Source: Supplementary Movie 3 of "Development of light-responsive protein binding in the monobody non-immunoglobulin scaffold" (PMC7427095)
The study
The authors insert AsLOV2, a blue-light-sensitive plant protein domain, into a monobody (a small synthetic binding protein) that binds the SH2 domain of human Abl kinase, and test the binding of this chimera, OptoMB, in different light conditions.

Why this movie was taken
It tests illumination restricted in space. No cells are present. Two Ni-NTA agarose beads coated with His-tagged OptoMB sit in 2 µM purified YFP-SH2, equilibrated in the dark beforehand. Grey levels are YFP fluorescence, reporting where YFP-SH2 is; coated bead surfaces appear as rings. Single panel, spinning-disk confocal, 20X objective. A 120 x 120 µm square of 450 nm light, not drawn in the frames, is aimed at one bead only (the top right one, according to the legend). The blue bar at bottom left marks when the light is on. The clock is hh:mm, 00:00 to 01:00. The legend says one image every 2 min, but 121 frames in 1 h implies about 30 s. Scale bar 50 µm per the movie legend (the related figure says 100 µm).

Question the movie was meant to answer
What happens to the YFP signal on each bead over time as the local blue light is switched on and off?

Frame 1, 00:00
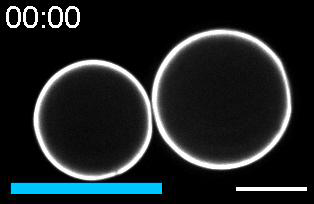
OptoMB's dark state binds SH2: after equilibration in the dark, both beads carry a dense shell of YFP-SH2, seen as continuous, similarly bright rings. His-tagged OptoMB is held by Ni-NTA on the agarose, while YFP-SH2 exchanges between these fixed sites and the solution. The free 2 µM pool is almost invisible at this contrast, so the protein must be strongly concentrated at the surface. The signal fades inward, and the bead cores are dim, suggesting that most occupied sites lie in the outer agarose. The rings look saturated, so their similarity does not prove equal loading, and a small early change could be hidden.

From other work, blue light makes AsLOV2's flavin form a bond with a nearby cysteine, and its C-terminal Jα helix undocks and unfolds; in the dark this reverses, typically within about a minute. Inside a monobody, that movement could distort the SH2-binding surface. The experiment asks whether illuminating one bead changes its YFP-SH2 occupancy, reversibly, while its touching neighbour serves as a control sharing the same solution. The bar shows that light is already on, but neither shell is visibly different yet, so this frame is effectively the dark-adapted starting point.

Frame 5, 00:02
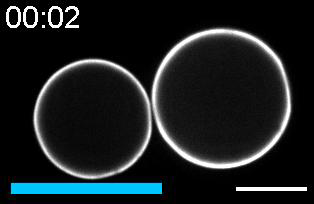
The smaller, lower-left bead is losing YFP-SH2 under blue light: its shell dims and narrows progressively over two minutes, all the way round. The larger bead loses some signal too, but keeps a much brighter shell. This fits lit OptoMB holding SH2 less tightly, so that YFP-SH2 leaves for the solution. LOV photoactivation typically takes seconds under strong light, so the slower, minute-scale loss probably reflects unbinding plus rebinding to neighbouring sites before escape. The narrowing need not mean the shell is shrinking, since a saturated ring looks thinner as it fades.

The strongly responding bead is not the top-right one the legend names as the target. Either the legend and this view disagree, or the beads differ in loading or response; the frames cannot settle which. The larger bead's weaker loss could come from stray blue light, YFP excitation activating LOV, or bleaching. Bleaching could also contribute on the smaller bead; recovery in darkness would argue for reversible unbinding.

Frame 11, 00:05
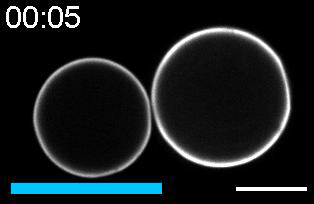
The smaller bead keeps losing bound YFP-SH2 under continuous blue light: its shell falls from near-white to mid-grey in small, steady steps around the whole circumference, and its core darkens slightly. Occupancy is still declining at five minutes, so the bead has not reached a new balance between release and rebinding. With the ring now below saturation, this is a real drop in fluorescence that clipping no longer hides.

The larger bead stays bright over most of its shell but fades where it faces its neighbour. That pattern suggests the smaller bead is the actual target. If the scale bar is 50 µm, a 120 µm square centred there would cover the whole smaller bead, about 83 µm wide, and could spill onto the larger bead's near edge. Scattered light could do the same.

Bleaching by YFP imaging, shared by both beads, cannot alone explain the difference; local bleaching by the 450 nm light remains possible until darkness tests recovery.

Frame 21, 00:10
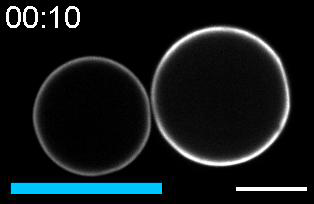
The smaller bead continues to release YFP-SH2 under blue light, but the loss appears to be slowing: its shell falls evenly from mid-grey to a dimmer grey, with little change between successive frames by the end. This is what would be expected as the bead approaches a lit-state balance, with weaker binding by OptoMB but 2 µM YFP-SH2 still available to rebind. A faint, continuous ring remains, so occupancy is reduced, not abolished; the final plateau has not clearly been reached.

The larger bead also loses signal, most clearly along the side facing its neighbour, while its far side stays bright. The graded loss supports light spilling outward from a target on the smaller bead. YFP-SH2 set free there does not visibly build up on the larger bead or in the gap; it probably diffuses into the much larger solution volume, although saturation could hide a small gain on the brightest arcs. Bleaching remains untested while the light stays on.

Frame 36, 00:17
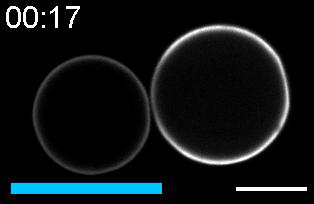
The smaller bead is still losing YFP-SH2 after 17 minutes of blue light, its thin shell fading evenly and slowly with no pause. The balance suggested in the last note has therefore not been reached. LOV activation should have finished long ago, so this slow tail probably reflects YFP-SH2 rebinding repeatedly as it works its way out of the porous outer agarose, perhaps with some bleaching added.

The larger bead now shows a clear gradient of occupancy: its shell facing the neighbour has fallen to a dim grey, while the far arcs stay bright and have thinned only slightly. Because this contrast lies within one bead bathed in one solution, differences in loading between beads are unlikely to explain it. Local light dose is the simpler cause, with OptoMB fixed in place and each patch responding to the light it receives. The slight fading on the far side fits weak scatter or imaging bleaching. Only darkness can separate release from local bleaching.

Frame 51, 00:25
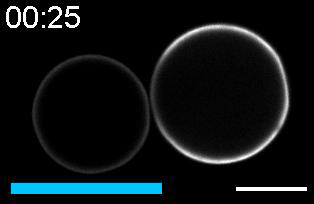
The smaller bead keeps releasing YFP-SH2 under blue light: its faint shell loses about another third of its brightness over eight minutes, evenly all the way round. The absolute steps are small because little is left, but the bead is not at balance. Lit OptoMB still seems to hold some SH2, or protein is leaving slowly from within the agarose; the remaining shell stands out from a solution and bead core that both read black, so it is not plain background. Bleaching alone is an unlikely cause of so large a fractional loss: in the paper's companion recording, a bead coated with the monobody HA4, which lacks the LOV domain, lost only about a fifth of its measurable core signal over 36 minutes of blue light and imaging.

The larger bead stays dim toward its neighbour, and its far arcs slip from near-white to light grey. Loss is strong at the near edge but falls to a low, nearly uniform level within about 20 µm, so the bead probably lies across the soft edge of the illuminated area, with weak scattered light beyond. Because LOV domains continually revert in darkness, weak light would keep only a fraction of OptoMB in the lit state. Repeated YFP imaging could equally cause the far-side fading, by bleaching or by weakly activating LOV. The light has not yet been switched off, so reversibility remains untested.

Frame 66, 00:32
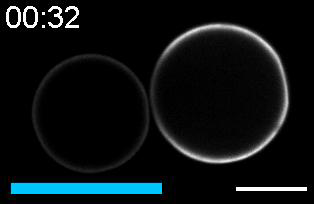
The smaller bead is still draining YFP-SH2 and has not reached a lit steady state: its faint, even shell loses about a quarter of its remaining brightness over seven minutes of continued blue light, with no distinct step. Release still exceeds rebinding, although the absolute loss per minute is now small because most of the releasable YFP-SH2 has gone. What remains is probably weak binding by lit OptoMB to the 2 µM YFP-SH2 pool, plus protein escaping slowly from the agarose.

The larger bead's shell facing the neighbour also loses about a quarter, while the far arcs fade by less than a tenth. The persistence of this pattern suggests that OptoMB stays anchored and that exchange through the shared solution does not even out occupancy. Bleaching may weigh more on the far arcs: dark-state OptoMB should hold each YFP-SH2 longer, so bleached molecules would be replaced slowly, whereas faster exchange on the lit bead would refresh them. Blue light is still on, so neither rebinding nor bleaching has been tested.

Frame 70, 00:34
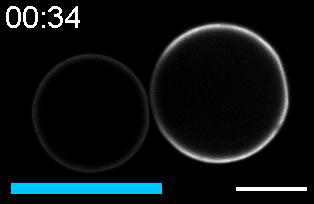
The lit bead goes on losing YFP-SH2 slowly under continued blue light. Over these two minutes its faint, even shell dims by about 7%, a small but steady decline that continues the previous drift, and the larger bead's shell facing its neighbour dims by a similar fraction. The larger bead keeps its pattern, dim toward the neighbour and bright on the far arcs. Release therefore still slightly exceeds rebinding on the lit bead, which is near the bottom of its decline but not yet balanced.

If OptoMB's LOV domain reverts within about a minute, as is typical for AsLOV2, this low occupancy is probably being maintained actively: light must keep returning OptoMB to its weak-binding state as fast as it relaxes. Rebinding should then begin soon after the light goes off, but the bar shows that it is still on, so reversibility and bleaching remain untested.

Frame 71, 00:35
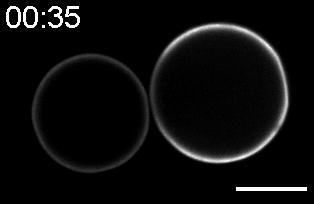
The smaller bead has begun to regain YFP-SH2 now that the blue light is off. In the first image without light, about half a minute after the last lit one, its shell brightens by roughly 60%, evenly all round, abruptly reversing the slow decline. The larger bead responds in the same direction but more weakly: its shell facing the neighbour gains about a quarter and its far arcs only a few per cent. The gain thus follows the earlier loss, and the larger bead's core does not brighten, so a general rise in detection is unlikely.

The likely cause is LOV reversion in the dark: as the Jα helix redocks, OptoMB regains its SH2-binding surface and captures YFP-SH2 from the 2 µM pool. The early, uniform onset fits the idea that light was actively maintaining the low occupancy, with OptoMB still anchored on the bead.

Permanent bleaching alone cannot raise the signal. However, fresh YFP-SH2 replacing bleached molecules, or YFP recovering from a reversible dark state, could contribute to this first gain. How far the shell refills will be a stronger test.

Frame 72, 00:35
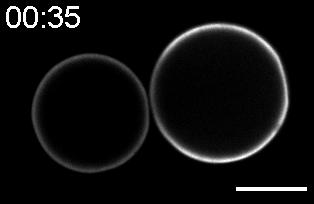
The smaller bead keeps regaining YFP-SH2 in the dark. Over about half a minute its shell brightens by a further third, evenly all the way round, so the rise in the last note was the start of a sustained recovery rather than flicker. The larger bead regains signal too: its shell facing the neighbour brightens by about a quarter and its far arcs by about 5%. The sites that lost most YFP-SH2 under light are therefore refilling most, as expected if their OptoMB is still anchored and is returning to its binding state.

The smaller bead's step is about as large as the one before it. That fits gradual LOV reversion restoring binding sites, and is harder to explain as a one-time optical change when the light went off. Refilling probably also depends on diffusion, which must bring enough YFP-SH2 from a dilute 2 µM pool to fill a dense layer of sites. The even rise suggests that supply is similar all round, even near the contact between the beads. Replacement of bleached molecules or recovery of YFP from a dark state could still contribute, because the shell remains far below its starting brightness.

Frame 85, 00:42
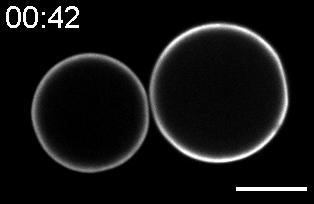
The smaller bead refills with YFP-SH2 through seven minutes of darkness: its shell climbs evenly from dim to mid-grey, fastest over the first few minutes and more slowly by the end. A large, sustained gain supports reversible binding and shows that permanent bleaching cannot explain most of the earlier loss, though reversible YFP dimming is not formally excluded. LOV reversion, typically about a minute, should be nearly complete, so the slower rise probably reflects diffusion from the 2 µM pool into a dense, porous layer of recapturing sites.

The larger bead recovers too, along its dim side and also on its far arcs, which return from light grey to near-white. This weakens my earlier suggestion that YFP imaging caused much of the far-side fading, because imaging continues while the signal rises; scattered blue light is likelier. The smaller bead remains below its starting brightness, so refilling is incomplete, or some YFP or OptoMB has been lost.

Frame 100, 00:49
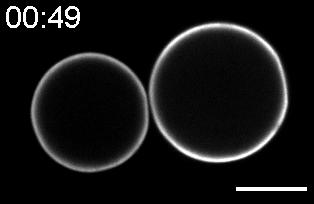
The smaller bead is still taking up YFP-SH2 in the dark, but more slowly: its shell gains a little over a tenth in brightness over seven minutes, evenly all round, and remains mid-grey. The larger bead's shell facing the neighbour gains by a similar fraction. Its far arcs stay level, and because parts of them are below saturation, this is a real plateau there, still short of their starting brightness.

If LOV reverts within about a minute, lit-state OptoMB left over from the illumination cannot explain the remaining shortfall. The shortfall is largest where blue light acted most, but the far arcs share a smaller one, so imaging bleaching or a slight focus change may contribute on both beads. On the smaller bead, slow loading is one possibility: YFP-SH2 arriving from a 2 µM pool is repeatedly captured as it moves into the porous agarose, and the beads had been equilibrated beforehand. Alternatively, blue light may have permanently disabled some OptoMB, or bleached YFP-SH2 may still occupy sites; long irradiation is known to oxidise residues in AsLOV2 and release its flavin (PMC7058016). A continued climb would favour slow loading; a firm plateau would favour permanent loss.

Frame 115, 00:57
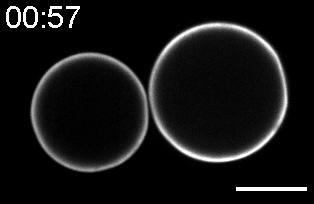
The smaller bead is still gaining YFP-SH2, at about half its previous rate: over almost eight minutes of darkness its shell brightens evenly by about 5%, a slow but steady rise. The larger bead's shell facing the neighbour rises by a similar fraction, while its far arcs hold level. Capture therefore still slightly exceeds release where light had drained the beads most.

By the test set in the last note, the continued climb gives some support to slow loading of the porous agarose. It does not exclude lasting loss, because the climb is slowing while the shell remains well short of its start: some OptoMB may be disabled or shed, or bleached YFP-SH2 may still occupy sites. The level far arcs, also short of their start, point to some loss shared by both beads. Because the starting rings were saturated, only an upper limit is available: the smaller bead's shell has regained no more than about 60% of its starting peak brightness. The movie still shows that most of the visible light-driven change came with substantial, though partial, reversal in the dark.

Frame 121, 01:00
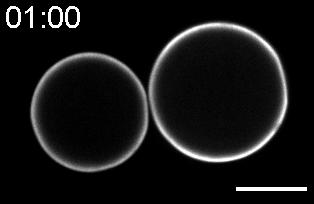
The lit bead holds its partly recovered load of YFP-SH2 through the last three minutes of darkness: its shell stays an even mid-grey and gains only about 1%, close to flicker but in line with the slow rise of the previous interval. The larger bead likewise keeps its bright far arcs and dimmer side facing the neighbour. Capture and release are therefore nearly balanced, but no firm plateau is established on the smaller bead, so slow loading and lasting loss both remain possible.

Over the hour, about 35 minutes of light drained YFP-SH2 mainly from the smaller bead and the larger bead's near edge, and about 25 minutes of darkness partly refilled both. This is best explained by LOV switching the affinity of anchored OptoMB, with the response following local light dose. With only one light-off transition, the movie does not test whether the refilled bead would release YFP-SH2 again, and the mismatch with the legend's named target remains unresolved.

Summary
Anchored OptoMB captures YFP-SH2 from a 2 µM pool, and blue light weakens that grip. At 00:00, with the light bar already on, both dark-equilibrated beads carry dense, saturated shells. By 00:10 the smaller bead has lost much of its YFP-SH2 evenly all round; by 00:34 it holds only a faint shell, still dimming slowly. The larger bead loses most along the side facing its neighbour and less, almost uniformly, beyond about 20 µm from that edge, as if the edge of the illuminated area crosses it. In darkness, from about 00:35, both beads regain signal from the first image. The smaller bead makes half of its recovery within about three minutes, reaches mid-grey by 00:42 and climbs ever more slowly to 01:00.

From other work, blue light undocks and unfolds AsLOV2's Jα helix, reversing in darkness within about a minute (wild-type time constant about 55 s, from PMC3867380). That probably distorts and then restores OptoMB's SH2-binding surface. Slower release and refilling probably reflect repeated rebinding and diffusion in agarose. Neither the conformational change nor single binding events are visible here.

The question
The movie answers partly. Under light, YFP signal falls strongly on the smaller bead (00:00, 00:10, 00:34) and less, except at its near edge, on the larger one. In darkness the signal rises on both, though the smaller bead's shell ends at no more than about 60% of its starting peak brightness (01:00). Sustained recovery argues against permanent bleaching as the main cause of loss. So does the companion recording, where a bead coated with HA4, which has no LOV domain, loses only about a fifth of its measurable core signal in 36 minutes of blue light. Together these support reversible, locally controlled binding. Three limits remain: saturated starting rings allow only limits on the fractions lost and regained; the light is switched off only once, so repeated cycling is untested; and the smaller, lower-left bead responds most, although the legend names the top-right bead.

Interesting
The larger bead keeps a drained patch beside a well-loaded shell for many minutes in shared solution. The transition is only about 20 µm wide, which suggests that each patch of OptoMB reports its own light dose, balancing activation against dark reversion. Fairly confident; test by mapping the illumination and titrating intensity.

The smaller bead drains over tens of minutes, much longer than typical LOV photoactivation, and refills faster than it drained. In a related light-switched nanobody, unbinding in the lit state takes about ten seconds (PMC7426870), so rebinding within dense agarose could set the pace here. Moderately confident; test with lower OptoMB density, excess unlabelled SH2 as competitor, and dissociation rates of OptoMB in solution.

Recovery is incomplete on both beads, but in different ways. The larger bead's far arcs level off below their start by about 00:44, while the smaller bead is still gaining slowly late in the hour. Slow loading could explain the climb; imaging bleaching, a slight focus change, or damaged or shed OptoMB could explain the shortfall. Low confidence; test with unsaturated imaging, a light-insensitive OptoMB control, separately labelled OptoMB, fresh YFP-SH2 and longer darkness.

